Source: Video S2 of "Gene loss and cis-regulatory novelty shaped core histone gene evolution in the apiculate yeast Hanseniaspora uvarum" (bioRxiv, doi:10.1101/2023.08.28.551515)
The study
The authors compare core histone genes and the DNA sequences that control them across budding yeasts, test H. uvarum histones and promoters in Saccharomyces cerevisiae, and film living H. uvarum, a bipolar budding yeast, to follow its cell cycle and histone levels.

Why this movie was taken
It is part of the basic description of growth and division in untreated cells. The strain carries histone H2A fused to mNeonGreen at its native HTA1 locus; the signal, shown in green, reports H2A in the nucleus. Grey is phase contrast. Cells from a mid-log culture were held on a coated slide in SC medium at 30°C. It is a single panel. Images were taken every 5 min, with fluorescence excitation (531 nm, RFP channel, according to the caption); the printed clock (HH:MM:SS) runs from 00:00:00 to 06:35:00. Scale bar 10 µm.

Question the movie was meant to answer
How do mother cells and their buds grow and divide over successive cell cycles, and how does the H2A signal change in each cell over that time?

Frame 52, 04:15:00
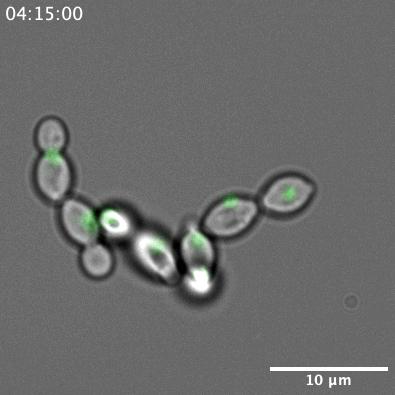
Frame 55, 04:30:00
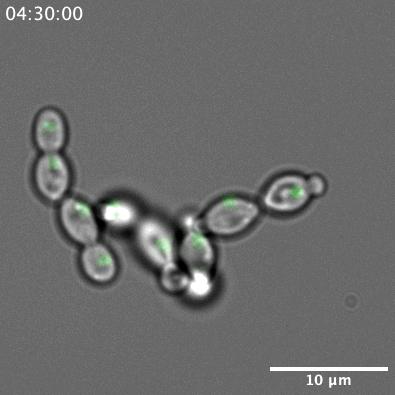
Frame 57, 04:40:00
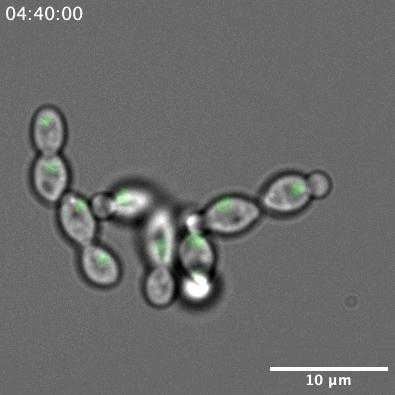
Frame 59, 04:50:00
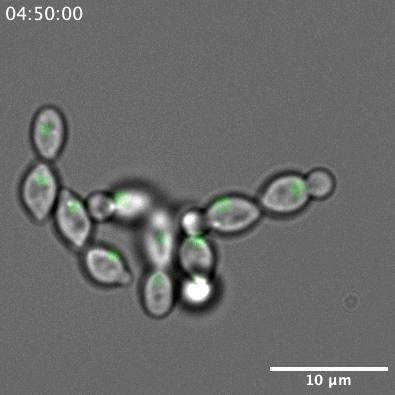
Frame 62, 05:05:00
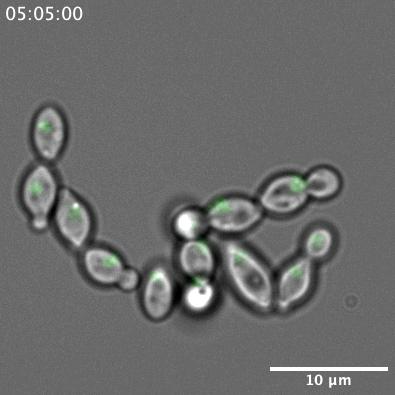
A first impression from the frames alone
The oversized cell born late seems to run two unusually short cycles. Seen: its nucleus is partitioned at 03:55, again by 04:50 and probably by 05:40, so anaphase-to-anaphase times are about 55 and 50 min. Second daughter: about 75 and 80 min; first daughter: about 80 and 70-75 min; the mother after the same delay: about 70 and 65 min. Anaphase intervals do not depend on when a tilted bud became visible, which weakens the hidden-bud explanation in the notes. Inference: large birth size may shorten the cycle, including the budded phase, which would give size control without the WHI5 brake reported missing in this lineage. The 05:40 division is the weaker point because the bud overlaps the mother.

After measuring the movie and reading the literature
Oversized yeast cell divides twice unusually fast
One yeast cell that became almost twice normal size because its mother divided late went on to divide twice in about 55 and 50 minutes instead of the 75 to 105 of its relatives, with the time saved while its buds were growing; whether its size is the cause is untested.

What is missing comes first. The claim that size shortens the cycle needs many oversized cells; this movie has one. A graded relation between birth area and next interval was tested and not found: rho -0.34 in six normal-sized daughters, -0.60 (p 0.16) with the oversized cell, and no ordering by size among four HU-released daughters in Video S3, where a large one was the slowest. Making oversized cells by a reversible delay cannot be done here.

The observation itself holds. Mother M buds at 02:15 in step with her daughter D1. D1's nucleus partitions at 03:10, when both buds measure about 7 um2. M's nucleus instead moves into the neck and bud and partitions only at 03:55; the bud grows to 12.8 um2, against 6.2-7.2 um2 in five others. It becomes cell B.

B partitions again at 04:50 and 05:40, 55 and 50 min apart. The first reader doubted the second. The nuclear signal settles it: from f68 to f69 B's falls from 6100 to 2593 and a spot appears in the bud, while M's stays high until f75. Ten of ten completed intervals in other undelayed cells are longer, 75-105 min.

The time is saved in one place. B takes the usual 20-25 min from partition to its next bud, but about 30-35 and 25 min from bud to partition, against 45-60 elsewhere. Its buds partition near normal area (7.0 and about 5-6 um2), so they fill faster. My inference, at about 40%, is that a larger cell feeds its bud faster.

The main rival, about 35%, is something left over from the delay: B's normal-sized daughter took 60 min and M took 60-70. Bud size is also not a sufficient trigger, since B as a bud passed the usual size 50 min before its mother divided. Uneven light damage remains possible, as unilluminated cells take about 60 min.

In Video S3, in four of four pairs, the daughter grown during the HU delay divides again before its mother. Daughters there are also larger, so size and daughter identity cannot be separated; in three undelayed pairs of the main movie daughters have no advantage. Video S1 has no nuclear marker.

The paper plots faster daughters after HU in Fig. S8B without a size explanation in the passages read; B's cycles are not plotted in Figs 4, 5 or S8. The nearest known result is bud-size-related control before anaphase in S. cerevisiae (PMC6085122), against a fixed budded time in giant cells (PMC6303054). What is left is a single-cell case of a known kind.

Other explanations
1. Acceleration left over from the delayed mitosis, shared by M and B and passed to Ba, independent of size. For: M 60-70 min, Ba 60 min at normal size, no graded size relation. Against: B is fastest and stays fast in a second cycle. About 35%.
2. Chance, or less light damage in B's branch: unilluminated cells take about 60 min (Fig. S8A). B lies about 3 SD below ten intervals that are not independent. About 12%.
3. Daughter rather than size effect. For: S3 and Fig. S8B. Against: no daughter advantage in three undelayed S2 pairs (80 vs 75, 105 vs 75, 80 vs 95 min). About 6% alone.
4. Wrong owner of the 05:40 bud, or hidden first bud. Against; unbudded at f51. About 4%.
5. Fixed budded timer. Against: B's budded phase is shortened in both cycles. Under 3%.

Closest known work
Nearest: PMC6085122 (opened by keyword), Garmendia-Torres 2018, S. cerevisiae with a histone marker. Same: bud-size-related control before anaphase, G2/M duration inversely related to bud volume at the end of S. Differs: species; no accelerated oversized newborn in the passages I read. 
PMC6303054 (opened by keyword), Allard 2018: giant S. cerevisiae keep a size-invariant budded time and daughter volume scales with mother; B differs on both counts, but is only twice normal. 
PMC10917516 (opened by keyword), published source: post-HU daughters faster than mothers, no size reading found. 
PMC4429581 (opening of abstract only): model of a growth-rate-dependent daughter sizer. 
Left as new: one untreated H. uvarum cell with two shortened budded phases after a spontaneous mitotic delay.

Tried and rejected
V bud owned by M: rejected by nuclear balance. Hidden tilted bud: rejected by f51. General late speeding-up: rejected, other late intervals are 75-105 min. Repeated or spliced frames: none in frame differences; the S2 clock agrees with Fig. 4C. Graded size relation: tested, not found. Bleaching lowers signal after f63 and green is blocky, so only changes over a few frames were used. Discarded: automatic segmentation of touching or defocused cells, V areas of 14-16 um2 and zero areas for Ba's bud in a check, wrong S3 crops.

